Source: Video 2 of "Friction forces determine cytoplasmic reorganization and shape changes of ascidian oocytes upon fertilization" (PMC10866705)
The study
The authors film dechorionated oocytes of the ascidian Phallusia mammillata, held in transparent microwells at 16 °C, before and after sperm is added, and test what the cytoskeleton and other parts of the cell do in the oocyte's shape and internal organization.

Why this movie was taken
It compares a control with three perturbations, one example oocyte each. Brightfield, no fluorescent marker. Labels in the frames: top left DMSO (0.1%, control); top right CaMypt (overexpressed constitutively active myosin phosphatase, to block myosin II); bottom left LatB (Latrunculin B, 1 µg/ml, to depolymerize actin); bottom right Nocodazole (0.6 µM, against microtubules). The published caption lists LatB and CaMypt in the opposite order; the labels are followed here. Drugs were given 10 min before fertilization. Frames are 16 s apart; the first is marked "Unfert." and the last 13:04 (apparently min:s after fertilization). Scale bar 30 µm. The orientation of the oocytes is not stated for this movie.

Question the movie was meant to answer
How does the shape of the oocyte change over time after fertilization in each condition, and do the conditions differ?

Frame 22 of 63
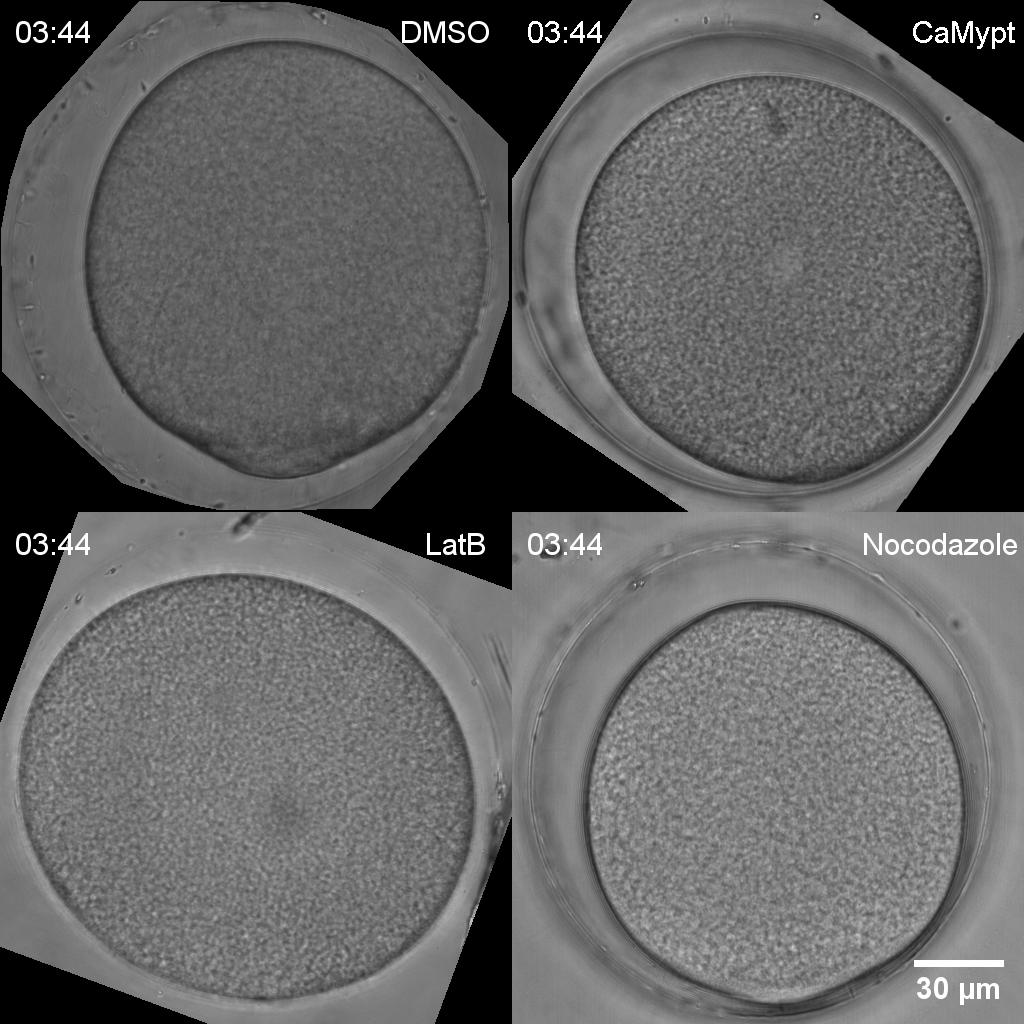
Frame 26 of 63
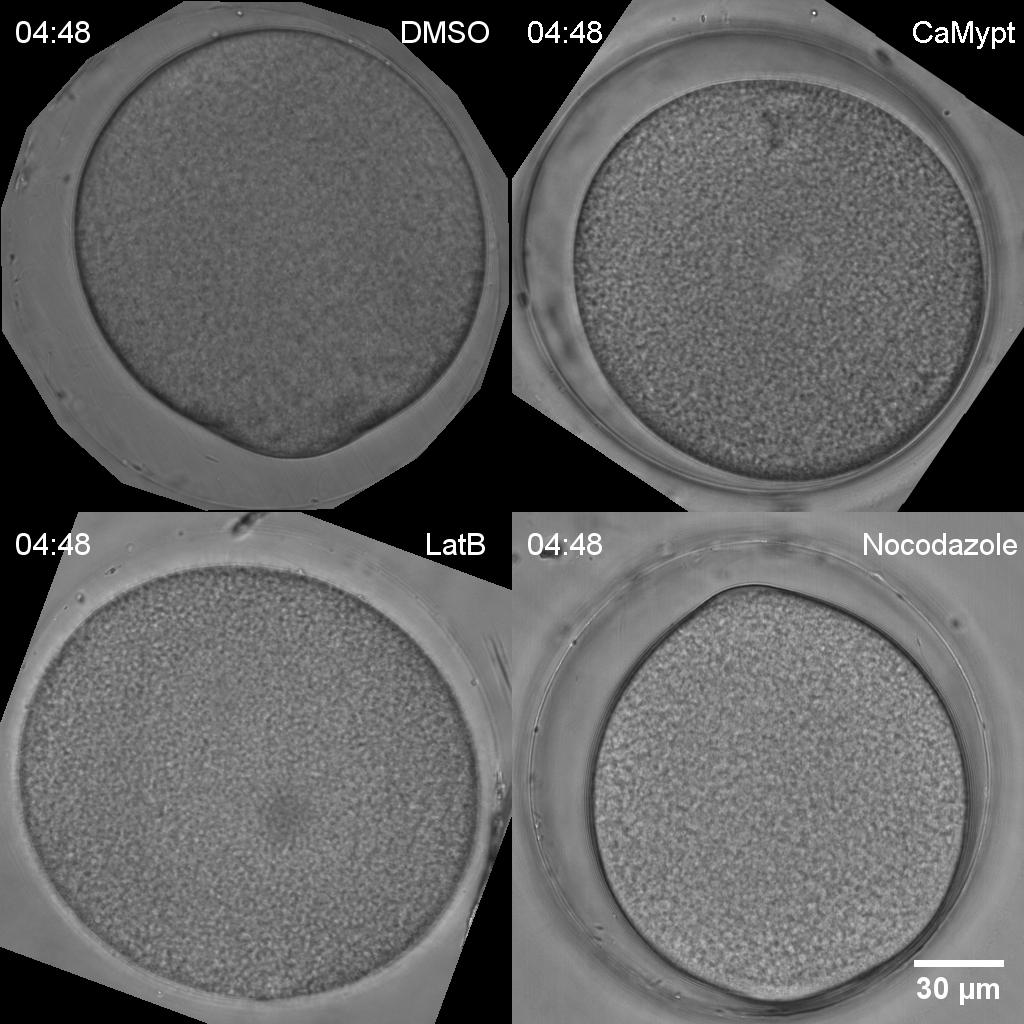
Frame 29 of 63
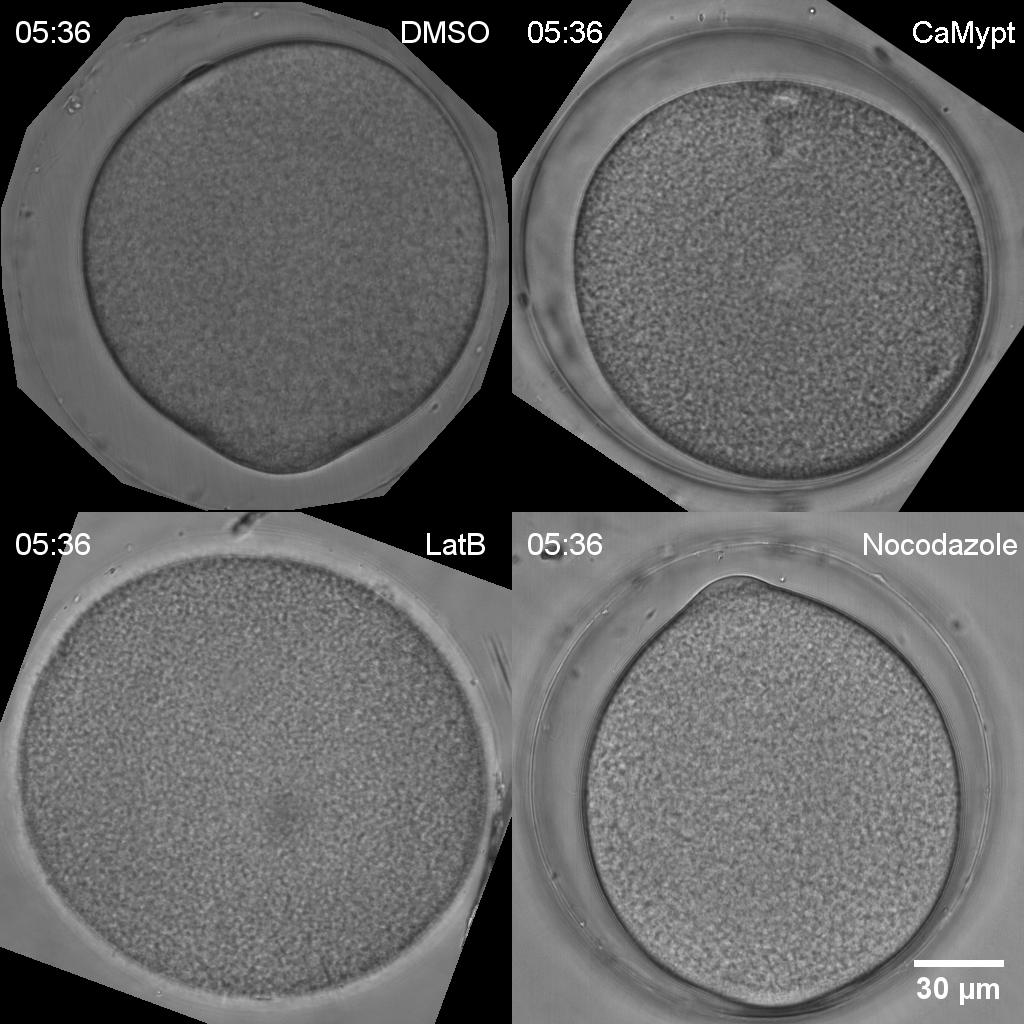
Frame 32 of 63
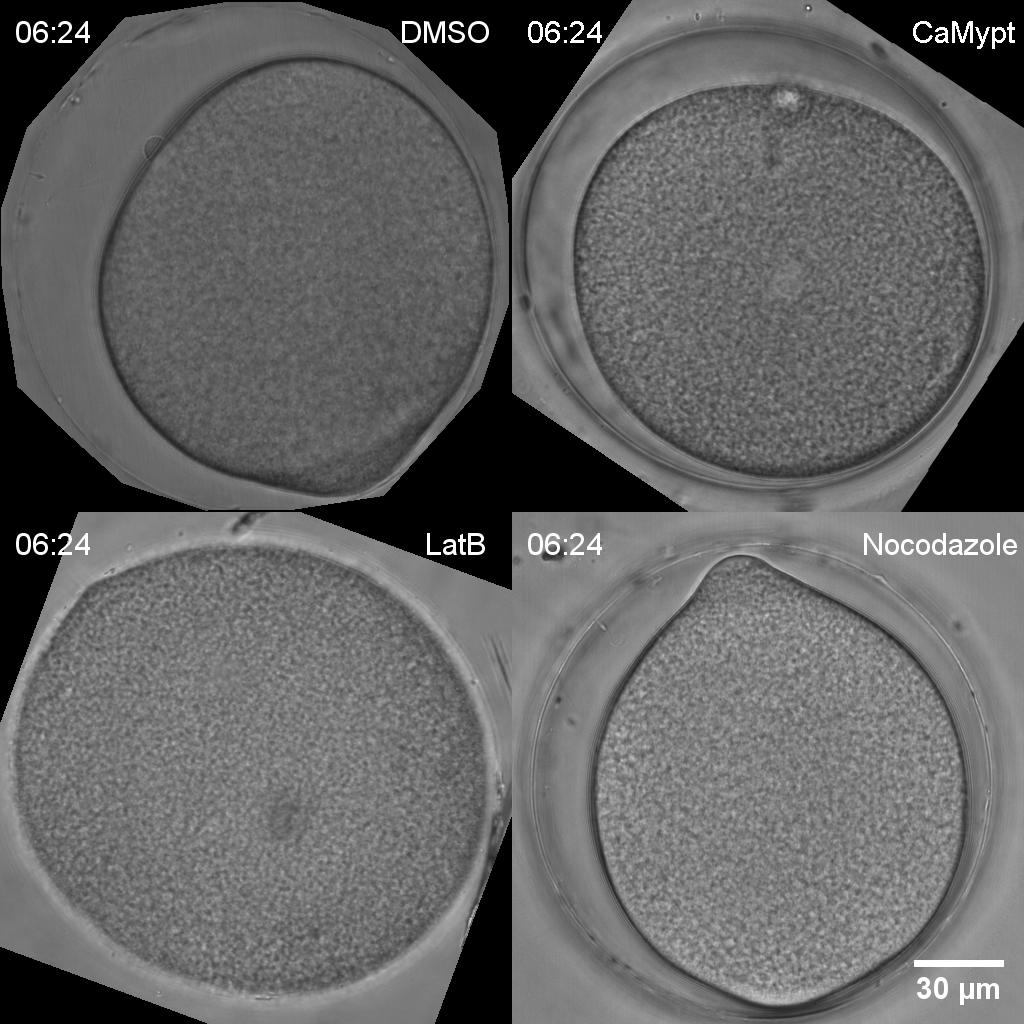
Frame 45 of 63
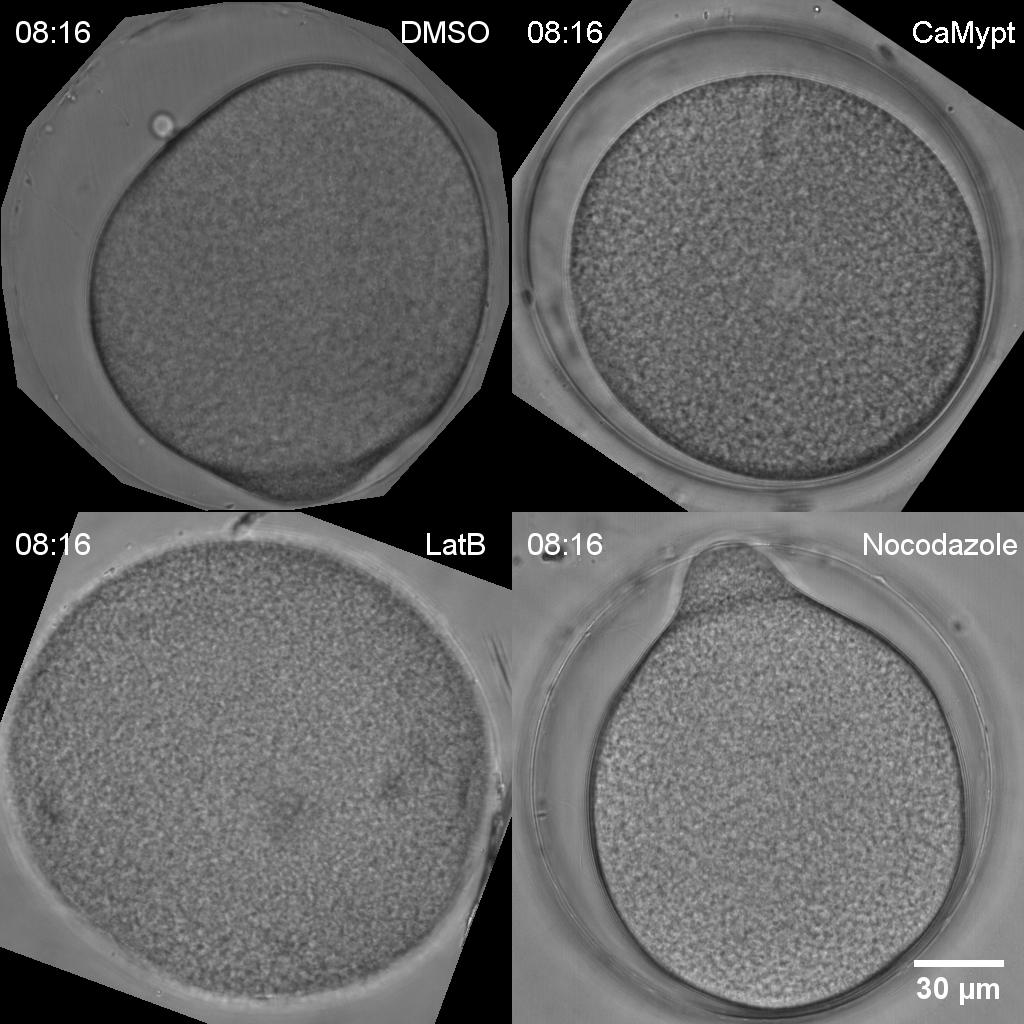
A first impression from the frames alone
Without drug-sensitive microtubules, the oocyte pushes out a giant, reversible animal-side protrusion. The end opposite the labelled pole bulges from about 03:44, becomes a cone by 06:24 and a necked dome by 08:16, then is fully taken back by about 10:08 with nothing left outside. It is far larger than the control's polar body bud and grows over the same minutes. Inference: the cortex near the unsegregated chromosomes may still receive an outpocketing signal, but without a spindle nothing confines its width or guides a completed furrow. Alternatively, contraction elsewhere squeezes cytoplasm into a locally soft cortex. The background does not predict a second, opposite protrusion.

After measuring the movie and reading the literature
Nocodazole egg briefly bulges at its animal end
In the one sea-squirt egg filmed in a microtubule drug, the end opposite the labelled contraction pole, probably where the polar body should come off, pushed out a broad dome roughly fifty times larger than a polar body and then took it back.

What could not be tested comes first: this egg carries no DNA or actin marker, and no other movie uses a microtubule drug. Cause is therefore untested, and the count is 1 of 1 filmed nocodazole oocyte. The one fixed nocodazole egg printed at 6 min speaks against generality: animal DNA, a vegetal actin cone and no dome.

What is seen is solid. The end opposite the labelled contraction pole begins as a low bulge near 04:00, is a cone by 06:24 and a necked dome at 06:56-08:48. At 08:00-08:16 its neck is 36-38 µm, its height 18-19 µm and its volume about 1% of the egg, some 50 times the control polar body as judged by eye. The dome is gone by 09:20, but a cone lingers and sharpens at 11:12 before the egg rounds at 11:28, later than the first reader said. The apex lies along the well rim from 06:40, so the wall may have shaped it.

The key doubt is which end this is. The dome looks strikingly like a normal contraction pole: dark, yolk-poor, bell-shaped, absorbed at a similar time. The labelled end has no dark cap. The paper's nocodazole kymograph puts its only strong feature at the vegetal pole, broadly as my trace does when centred on the dome. Yet two measures favour the printed label. The early contraction converges on the bottom and leaves a small bulge there at 3 min. Deep flow is upward in 5 of 5 early intervals and downward in 15 of 19 later ones; the control with known vegetal pole gives 3 of 3 and 19 of 19, and Extended Data Fig. 4 agrees. In-plane rotation was about 16 degrees. I place the dome on the animal side at about 85%. If so, the published kymograph may have plotted the dome as the contraction pole, unless it shows another oocyte.

The control buds its polar body in the same minutes; the treated egg never makes one. The best reading is a failed, outsized polar-body outpocket (about 55%). In mouse eggs a cortical cap protrusion survives nocodazole, as does a chromosome-linked Cdc42 cap, and Phallusia makes actin-capped outpockets. Passive bulging of the weak animal cortex remains open.

Two untreated controls and the DMSO panel lack the dome. Extra mean elongation in colchicine is only suggestive. The authors print the 6-min cone without comment and say only that nocodazole probably impairs polar body extrusion. This is a new case of a known kind: real, but single.

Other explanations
1. The dome is the contraction pole and the arrow is at the wrong end (about 15%). For: shape, dark yolk-poor content and absorption resemble the control CP in Supplementary Video 1 (CP 93-106 versus body 120 grey levels); the labelled end shows only a weak point after 4 min and no dark cap; the published kymograph has twin flanks at 'VP' from about 4.5 to 8 min and small spots near 'AP' at about 2.2 min, broadly the pattern my trace gives when centred on the dome, unless it shows another oocyte. Against: flow direction in both phases and the early bulge at the bottom.
2. Passive bulging of the weak animal cortex without a chromosome cue (about 25%). For: the paper finds less actin and a weaker cortex at the animal pole. Against: the dome grows after the 1-3 min contraction and during polar-body time. Not excluded; deep flow does not decide it, since the dome holds only about 1% of the volume.
3. Contact with the well as the cause (under 5%): the bulge starts in free space below the rim, though the wall may limit it later.
4. Image artefact (under 1%): outline, content and a growth sequence over more than 20 independent frames.

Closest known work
Nearest: PMC3179692 (opened): activated mouse eggs; cortical cap protrusion still forms after nocodazole. Same: spindle-independent protrusion at meiotic exit. Left as new: an ascidian egg, much larger than a polar body, taken back, beside the contraction pole.
PMC7162913 (opened): low-dose nocodazole in mouse; protrusion round unsegregated chromosomes, anillin ring at its neck, pinches off. Differs: residual microtubules and completion.
PMC3690527 (opened): nocodazole chromosome clusters keep a Ran-dependent Cdc42-GTP cap in mouse. Supplies a candidate cue; no giant dome in the passages read.
PMC7760350 (opened): Phallusia polar body 2 outpocketing, actin cap, two outpockets when the spindle fails to rotate. Same species; no nocodazole passage returned.
PMC3832532 (abstract opening only): starfish animal-pole tension falls before the polar body bulge.
PMC10569601 and PMC7571700 (abstract openings only): C. elegans polar body extrusion; in the first, microtubules oppose actomyosin-driven ingression.
No ascidian report of this dome was found in seven searches; older ascidian drug studies are mostly outside the searched set.

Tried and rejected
First contour followed the yolk boundary across the dome and overshot at the lower right; replaced by an inner-edge trace with hand-traced dome. Flow in the DMSO panel is unreliable before about 4.5 min (correlation about 0.2), so Supplementary Video 1 was the positive control; its frames 14-18 also fail. Flow after 8.5 min is mixed in sign in the nocodazole egg and was not used. I first suspected a mislabelled CP from the look of the dome, and lowered it because flow and the early bulge both point to a bottom vegetal pole. Mean aspect ratio was not taken as proof of repetition, since the end is not resolved and untreated controls elongate too. In the first version I used flow away from the dome against passive bulging; withdrawn, because the dome is only 1% of the volume.

